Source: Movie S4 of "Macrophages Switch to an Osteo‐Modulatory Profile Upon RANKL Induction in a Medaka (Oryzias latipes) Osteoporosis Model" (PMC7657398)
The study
The authors use transgenic medaka in which a heat-shock promoter drives RANKL, a signal that induces ectopic osteoclasts (bone-resorbing cells). They film macrophages and osteoclasts at the vertebral column and test what controls their behaviour.

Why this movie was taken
It is part of the basic description of cell behaviour after RANKL induction, at a late stage. One living, anaesthetised rankl:HSE:cfp/mpeg1:mCherry-F/ctsk:GFP embryo is filmed by confocal time-lapse from 54 h after heat-shock. Red is membrane-targeted mCherry under the macrophage promoter mpeg1; green is GFP under the osteoclast promoter ctsk (cathepsin K); yellow or orange means both signals overlap. Single panel showing part of the vertebral column, with arches and centra (vertebral bodies); AGM (aorta-gonad-mesonephros) is labelled below. Blue and white boxes were added by the authors to mark regions of interest. The printed clock (h:mm:ss) runs from 0:00:00 to 11:42:43 over 79 frames, about 9 min apart. Scale bar 50 µm.

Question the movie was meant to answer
How do green and red cells at the arches and centra behave over these hours, in shape, position, colour and contact with neighbours, especially in the boxes?

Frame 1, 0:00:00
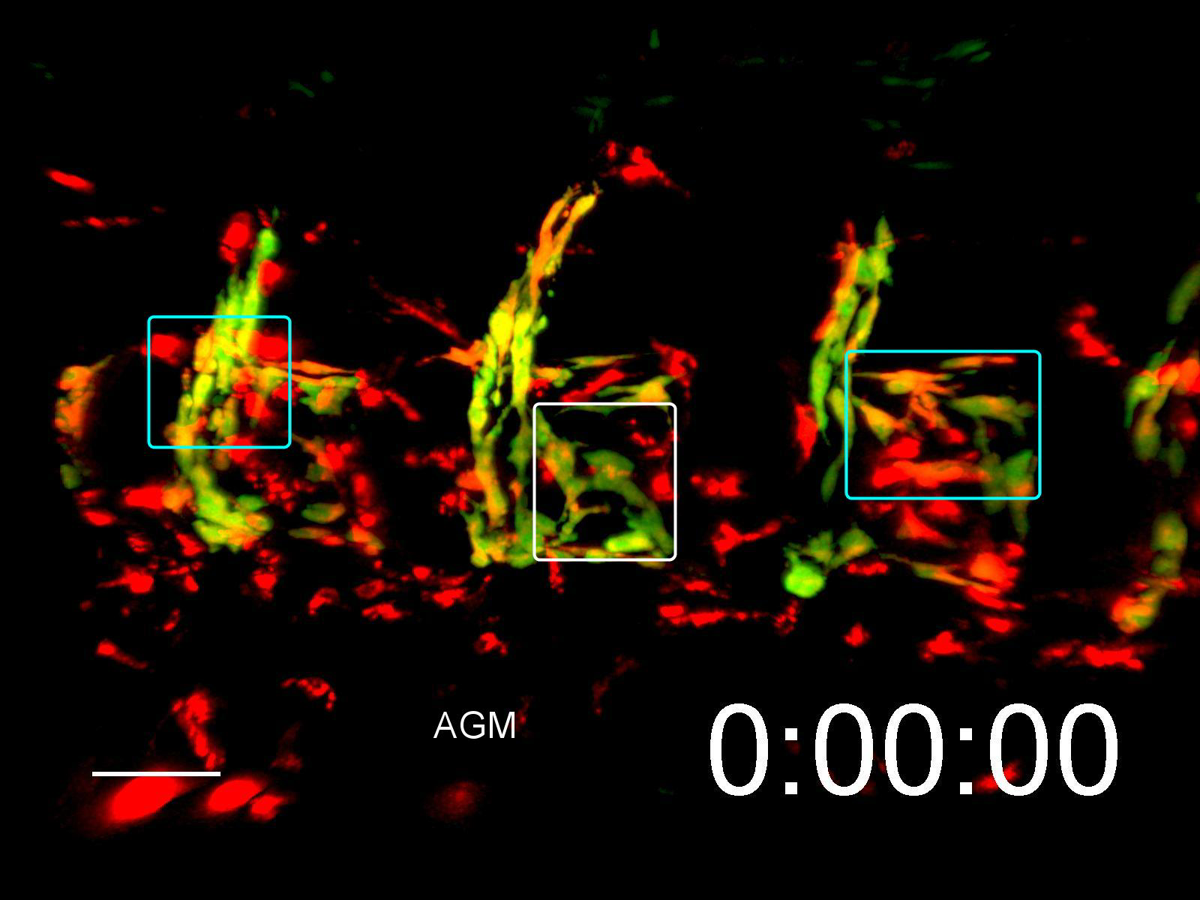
Osteoclasts differentiate from cells of the macrophage lineage when RANKL binds its receptor RANK. They normally settle on mineralised bone, seal against it, and secrete acid and proteases such as cathepsin K to resorb it. In this medaka, heat-shock has supplied RANKL throughout the body, and the film asks how the macrophages and the resulting osteoclasts move, change identity and touch one another once the response is well advanced. mpeg1 reports macrophage character and ctsk reports osteoclast differentiation, so a cell carrying both is probably a macrophage-derived osteoclast that is still turning over its older membrane label, although cells stacked in depth could also mimic overlap.

At 54 h after heat-shock, osteoclasts already occupy the skeleton. Elongated ctsk-positive cells, many also mpeg1-positive, lie packed along the neural arches, while on the centra they are flatter and branched, forming a loose meshwork in the white box. One rounded, strongly ctsk-positive cell sits at the ventral edge of a centrum. Macrophages with only mpeg1 are interspersed, close against osteoclasts in both blue boxes, and scattered between the column and the AGM; they may be a reserve of progenitors, scavengers, or both. A single frame cannot show recruitment, fusion or resorption.

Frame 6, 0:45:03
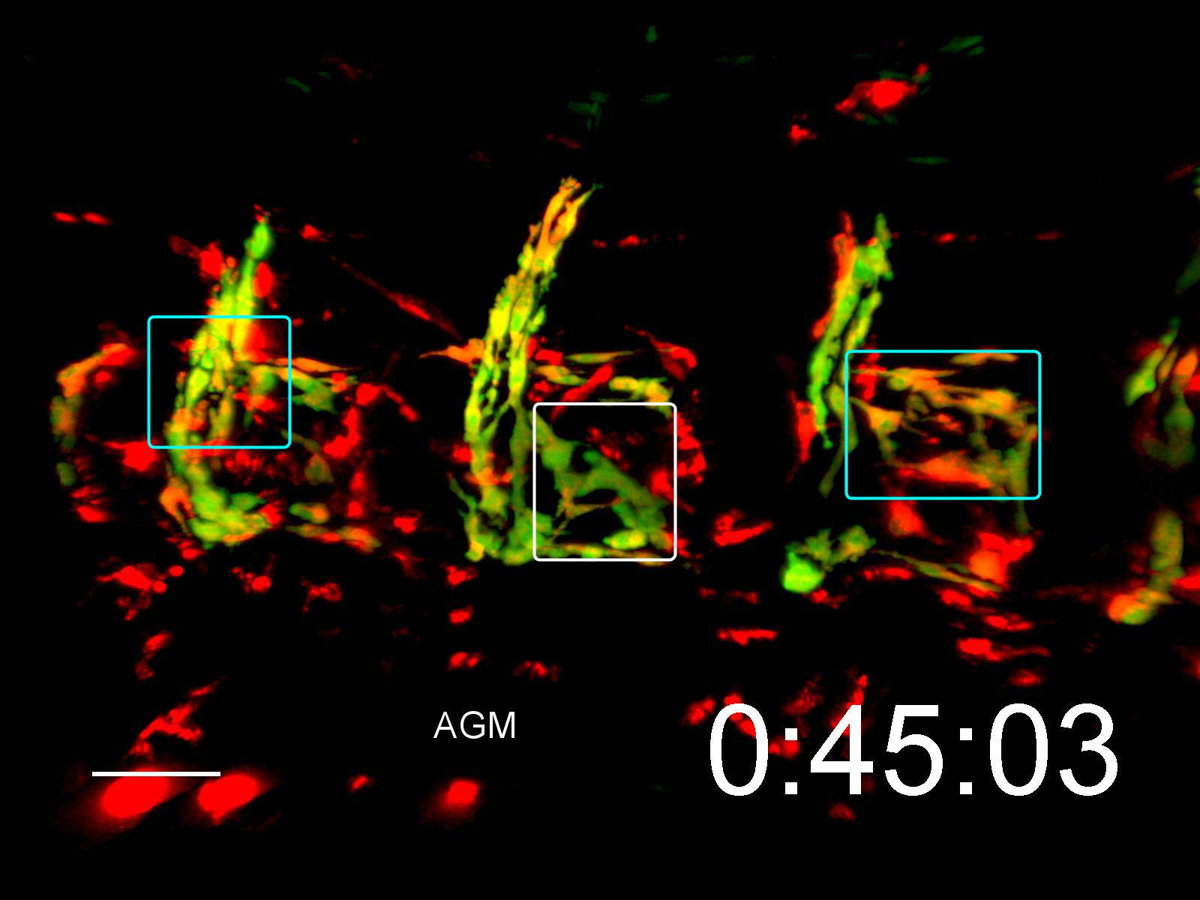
Three behaviours now separate. Free mpeg1-only macrophages patrol: between the column and the AGM their arrangement changes almost completely from one time point to the next, too fast to follow each cell. A few mpeg1-rich cells with little or no ctsk instead stay put. One lies beside the third arch and two sit on the ventral side of the centrum below the right box, all within a few micrometres of where they began. They may be macrophages that have settled on bone before differentiating. The ctsk-positive osteoclasts also hold their places, as expected if they are anchored to matrix, though adhesion itself is not visible.

Osteoclasts on the centra remodel their outlines. In the right blue box, double-positive cells lengthen and extend processes along the centrum until they appear to form a continuous strand, while in the white box the branched cells broaden into a diagonal band. Actin-driven protrusion probably underlies this; whether touching cells fuse cannot be told. A macrophage also presses among the osteoclasts in the right box within the first 18 minutes, then becomes thin and fragmented in outline. No ctsk switch-on is evident in it, so this is contact, perhaps surveillance, rather than demonstrated differentiation.

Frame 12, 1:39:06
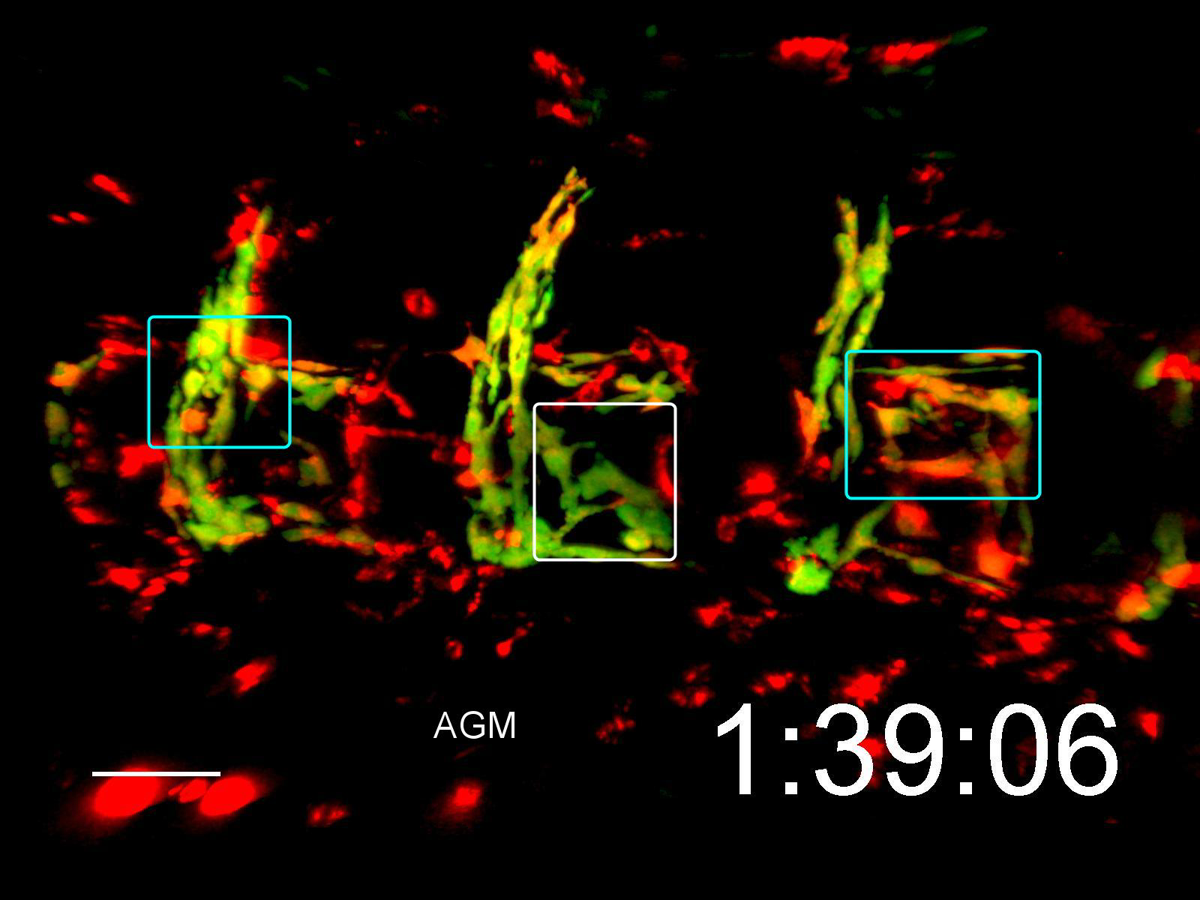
The osteoclasts keep their positions on bone but rework their processes, which probably lets them cover new matrix without migrating. In the white box the diagonal band narrows and opens wider gaps, yet thin bridges still link its branches. Below the third arch, the cell beside the rounded osteoclast sends an arm from about 1:12 dorsally onto the centrum, lengthening over half an hour, while its older thin link to the strand along the ventral edge remains. The rounded cell itself becomes more irregular. Small mpeg1-positive pieces touch its surface by the end; they could be macrophage processes or debris.

In the left blue box, rounded double-positive profiles now stand out among the elongated arch cells, through either shape change or arrival from another depth. Macrophages repeatedly visit the upper corner of the right box, again without clear ctsk activation, which favours transient contact. The stationary mpeg1-rich cell beside the third arch gains ctsk signal only in the last frame, across its own outline. It may be starting to differentiate, but overlap with a neighbouring osteoclast remains possible until the signal persists.

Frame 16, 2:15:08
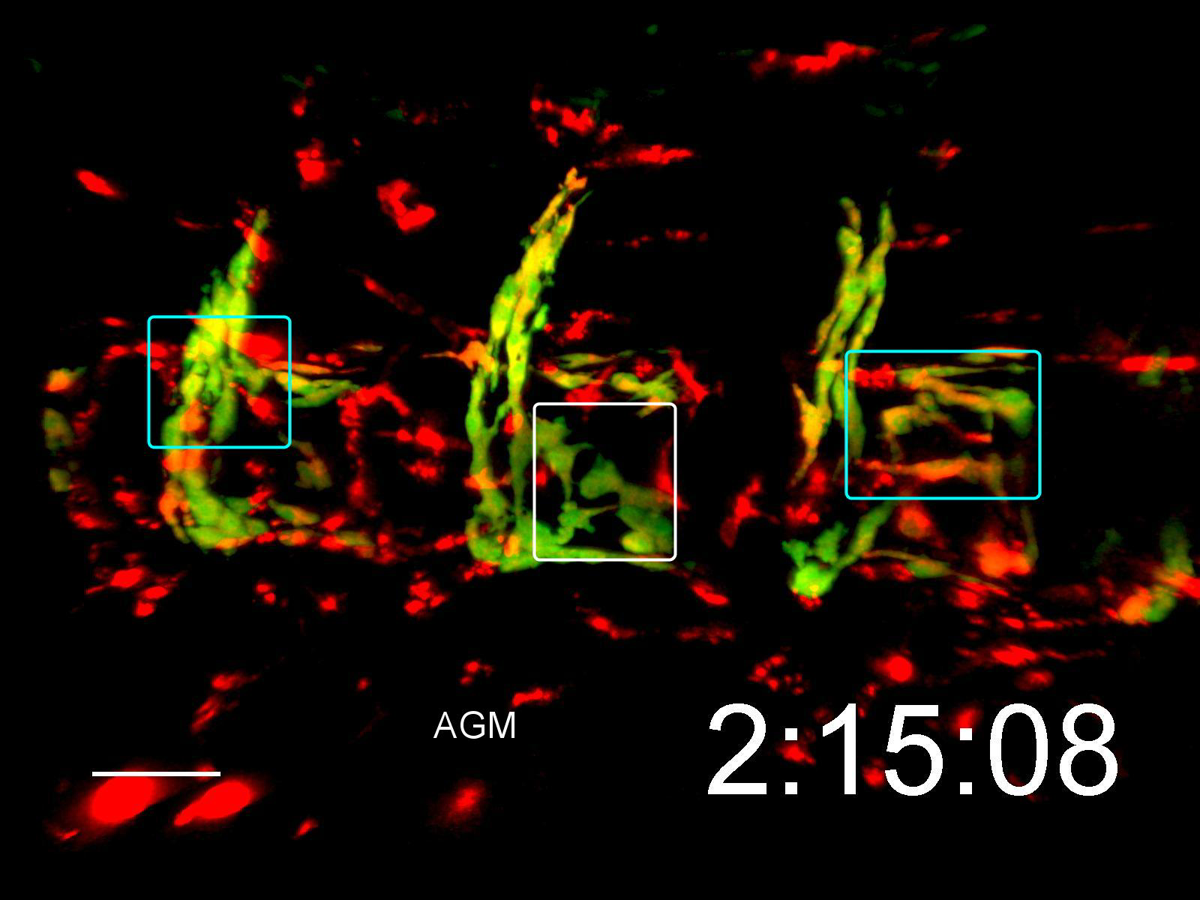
The osteoclasts keep their bone positions while macrophage traffic over them continues, and two earlier ambiguities shift. The mpeg1-rich cell beside the third arch has kept its ctsk signal throughout these 36 minutes, filling its own elongated outline, so a macrophage-lineage cell acquiring osteoclast character is now likelier than chance overlap, though not proven.

On the first arch, in contrast, a macrophage lying against the anterior edge just below the left blue box appears to slide onto the osteoclasts, and double signal appears there abruptly. That is too fast for new GFP to accumulate, so it probably reflects stacking.

Inside that box, a rounded double-positive cell loses its profile within half an hour, leaving a thin ctsk-positive process with mpeg1-only pieces beside it. It may have flattened, shifted in depth or been partly engulfed. A large macrophage nearby stays put, so not all macrophages patrol. In the white box, the osteoclast meshwork thins further, and macrophage pieces reach its arch-side edge.

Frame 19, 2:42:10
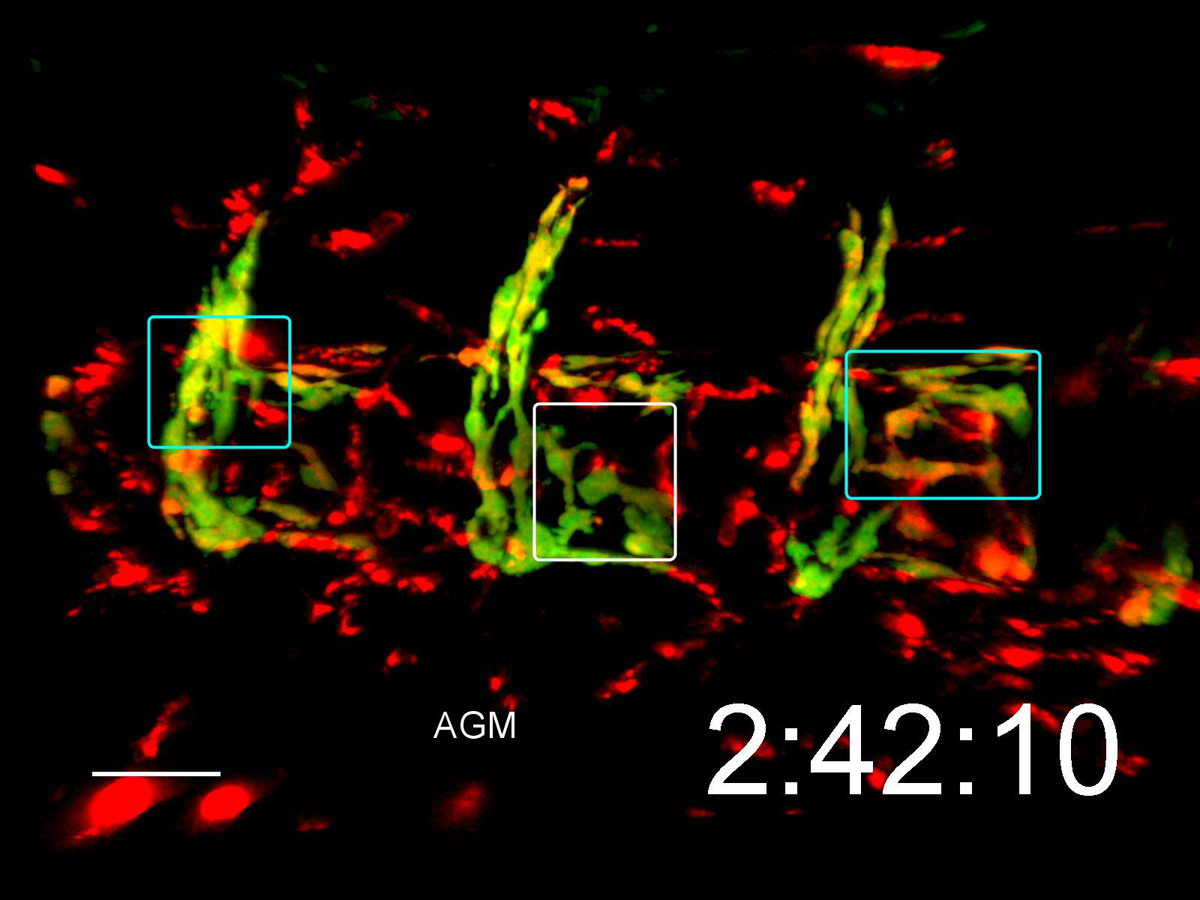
Macrophages keep making brief contacts with osteoclasts that barely move, the pattern expected if they are surveying or scavenging rather than joining them. In the right blue box, the macrophage at the upper arch-side corner shrinks back and is largely gone within about 18 minutes. A blurred mpeg1 signal then appears near the far side and sharpens by 2:42 into a macrophage lodged between the osteoclast strands, probably rising from another depth. The double-positive link it now seems to complete could be stacking. Another macrophage enters a gap in the white-box meshwork at 2:24 and has mostly left by 2:33, while the mpeg1 pieces beneath the rounded ventral osteoclast also disappear, so neither contact lasted.

The double-positive cell beside the third arch slims and lies closer along the bone, retaining both signals. A macrophage touches its ventral tip, then separates without evident fusion. This persistence strengthens the case for an osteoclast identity, but its origin by differentiation remains inferred.

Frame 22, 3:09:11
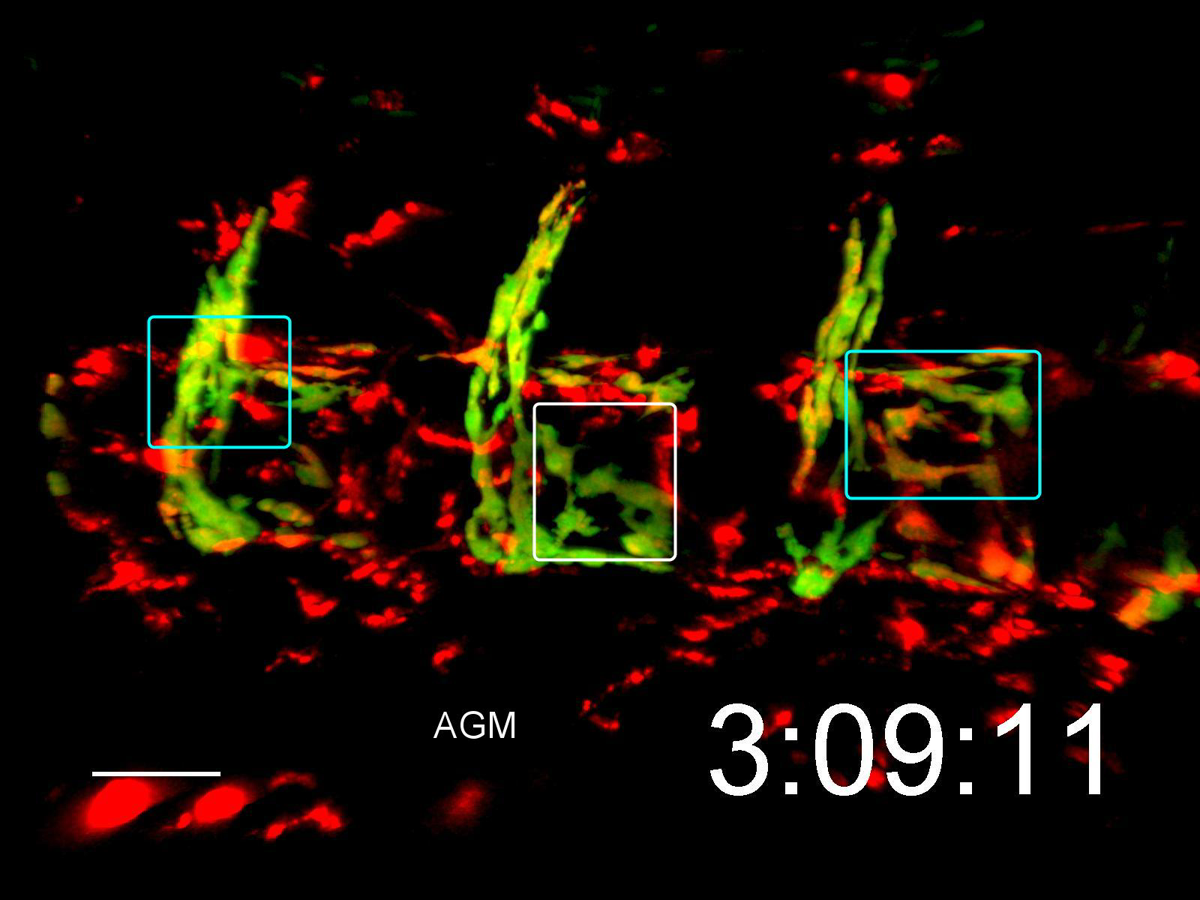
Two osteoclast behaviours seem to be running in parallel: bodies stay parked on bone while processes are withdrawn and rebuilt, and macrophages keep passing through. In the right blue box, the macrophage lodged between the strands dwindles to small fragments within 9 to 18 minutes. Its departure exposes a short ctsk-positive process that no longer reaches the lower strand, so the link suggested earlier was at least partly stacking. On the arch side, the lower strand meanwhile thickens a double-positive process toward the upper cell, probably by actin-driven extension.

Below the third arch, the osteoclast processes beside the rounded cell become thinner and more finger-like, while its body holds its place. Macrophages string out along the ventral edge of the centrum and gather around the arch by 3:09, one reaching between the arch tip and this osteoclast. They show no clear ctsk gain, so contact alone evidently does not bring rapid conversion. In the white box, the arch-side branch and diagonal band now appear to touch; fusion is not demonstrated.

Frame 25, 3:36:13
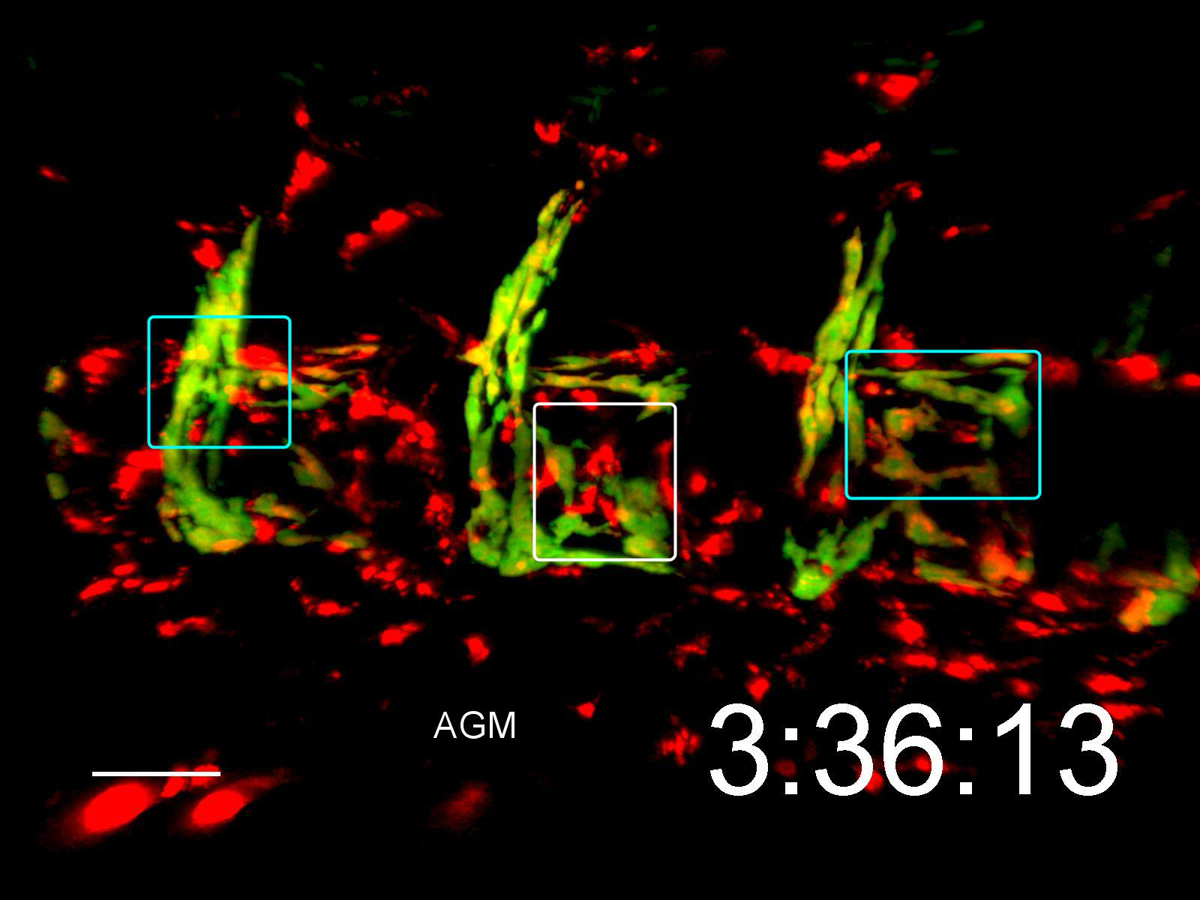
An osteoclast begins to come apart as macrophages converge on it. In the white box, the diagonal band pulls away from the arch-side branch by 3:18, so their earlier touch was brief or only apparent overlap, and its outline is already ragged before macrophages enter the box. By 3:27 several mpeg1-only macrophages have come in. By 3:36 they lie between branch and band, and small ctsk-positive specks, about 1.5 to 4 µm across, lie off the band's arch-facing edge while the rest draws into a compact mass. This order suggests that macrophages are reaching an osteoclast already in trouble, though nine-minute sampling cannot exclude that they help break it. None has gained clear ctsk signal.

Elsewhere a macrophage-lineage cell is probably differentiating. Of the stationary mpeg1-rich cells on the ventral side of the third centrum, the one nearer the arch keeps its place while its ctsk signal more than doubles between 3:09 and 3:36 and its mpeg1 weakens. Below the third arch, a macrophage meets the finger-like process at 3:27 and has left by 3:36, while small mpeg1 pieces stay where the process meets the rounded body. The double-positive arch cell keeps both signals, and the right-box strands hold position while their processes thin.

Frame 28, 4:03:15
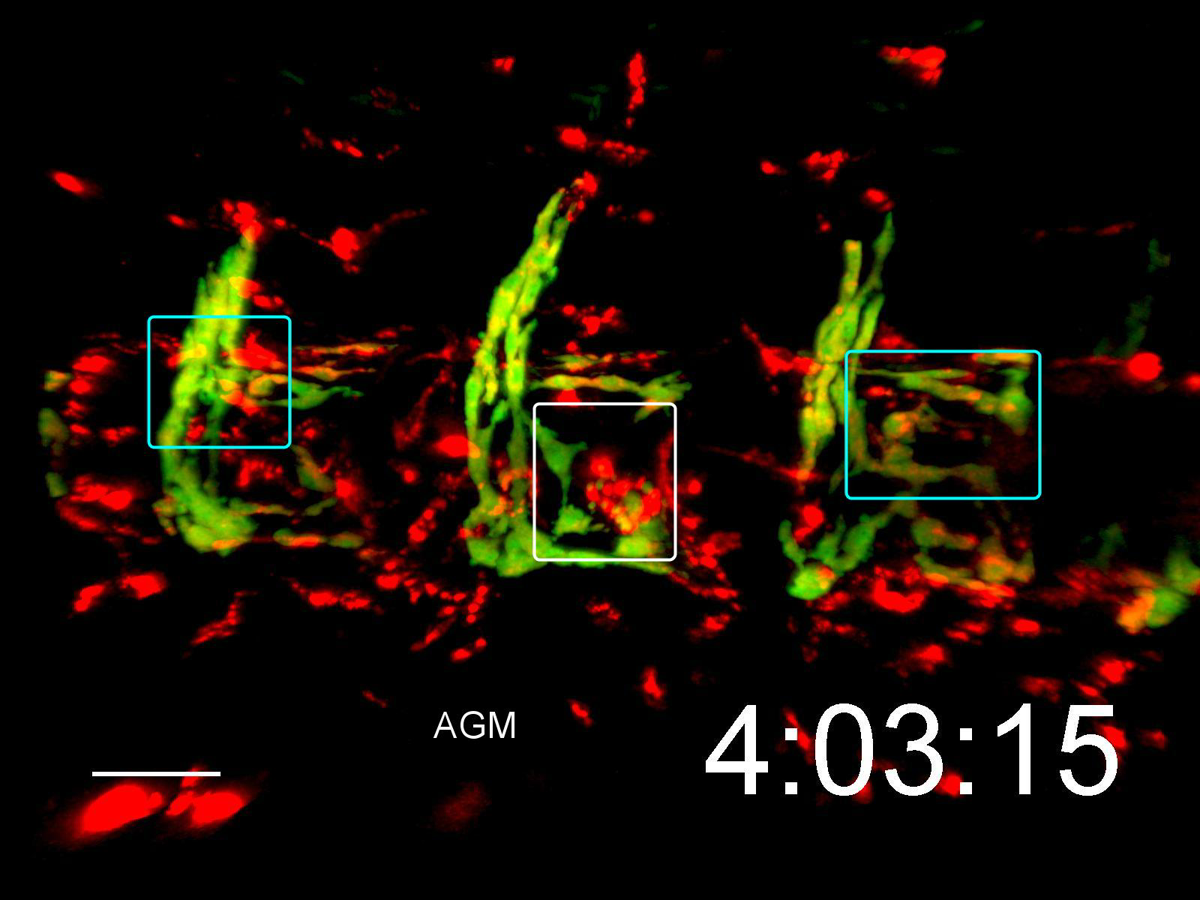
The osteoclast mass in the white box now breaks up, with macrophages probably taking up the pieces. The scattered specks multiply, and by 4:03 much of the body has given way to about ten round ctsk-positive beads, mostly 1.5 to 5 µm across and some carrying both signals, inside a tight cluster of macrophages. Rounded fragments wrapped by macrophages suggest cell death and efferocytosis, the engulfment of dying cells. In mouse bone, laser-killed osteoclasts likewise fragment into rounded pieces under 5 µm and draw in macrophages, whereas osteoclasts that divide by fission yield larger motile daughters without such an influx (PMC7938889). Shed vesicles or macrophages stacked over a living cell remain possible. New ctsk expression would more likely fill whole cells than appear as beads.

Macrophages arrived before most of the fragments appeared, so they could have sensed distress or helped cause the collapse. The response is local. The neighbouring arch-side osteoclast sheds its macrophage contacts and stays intact, with a thin neck to its ventral foot. Below the third arch, a macrophage lodges from 3:45 onward without evident harm to the osteoclast there.

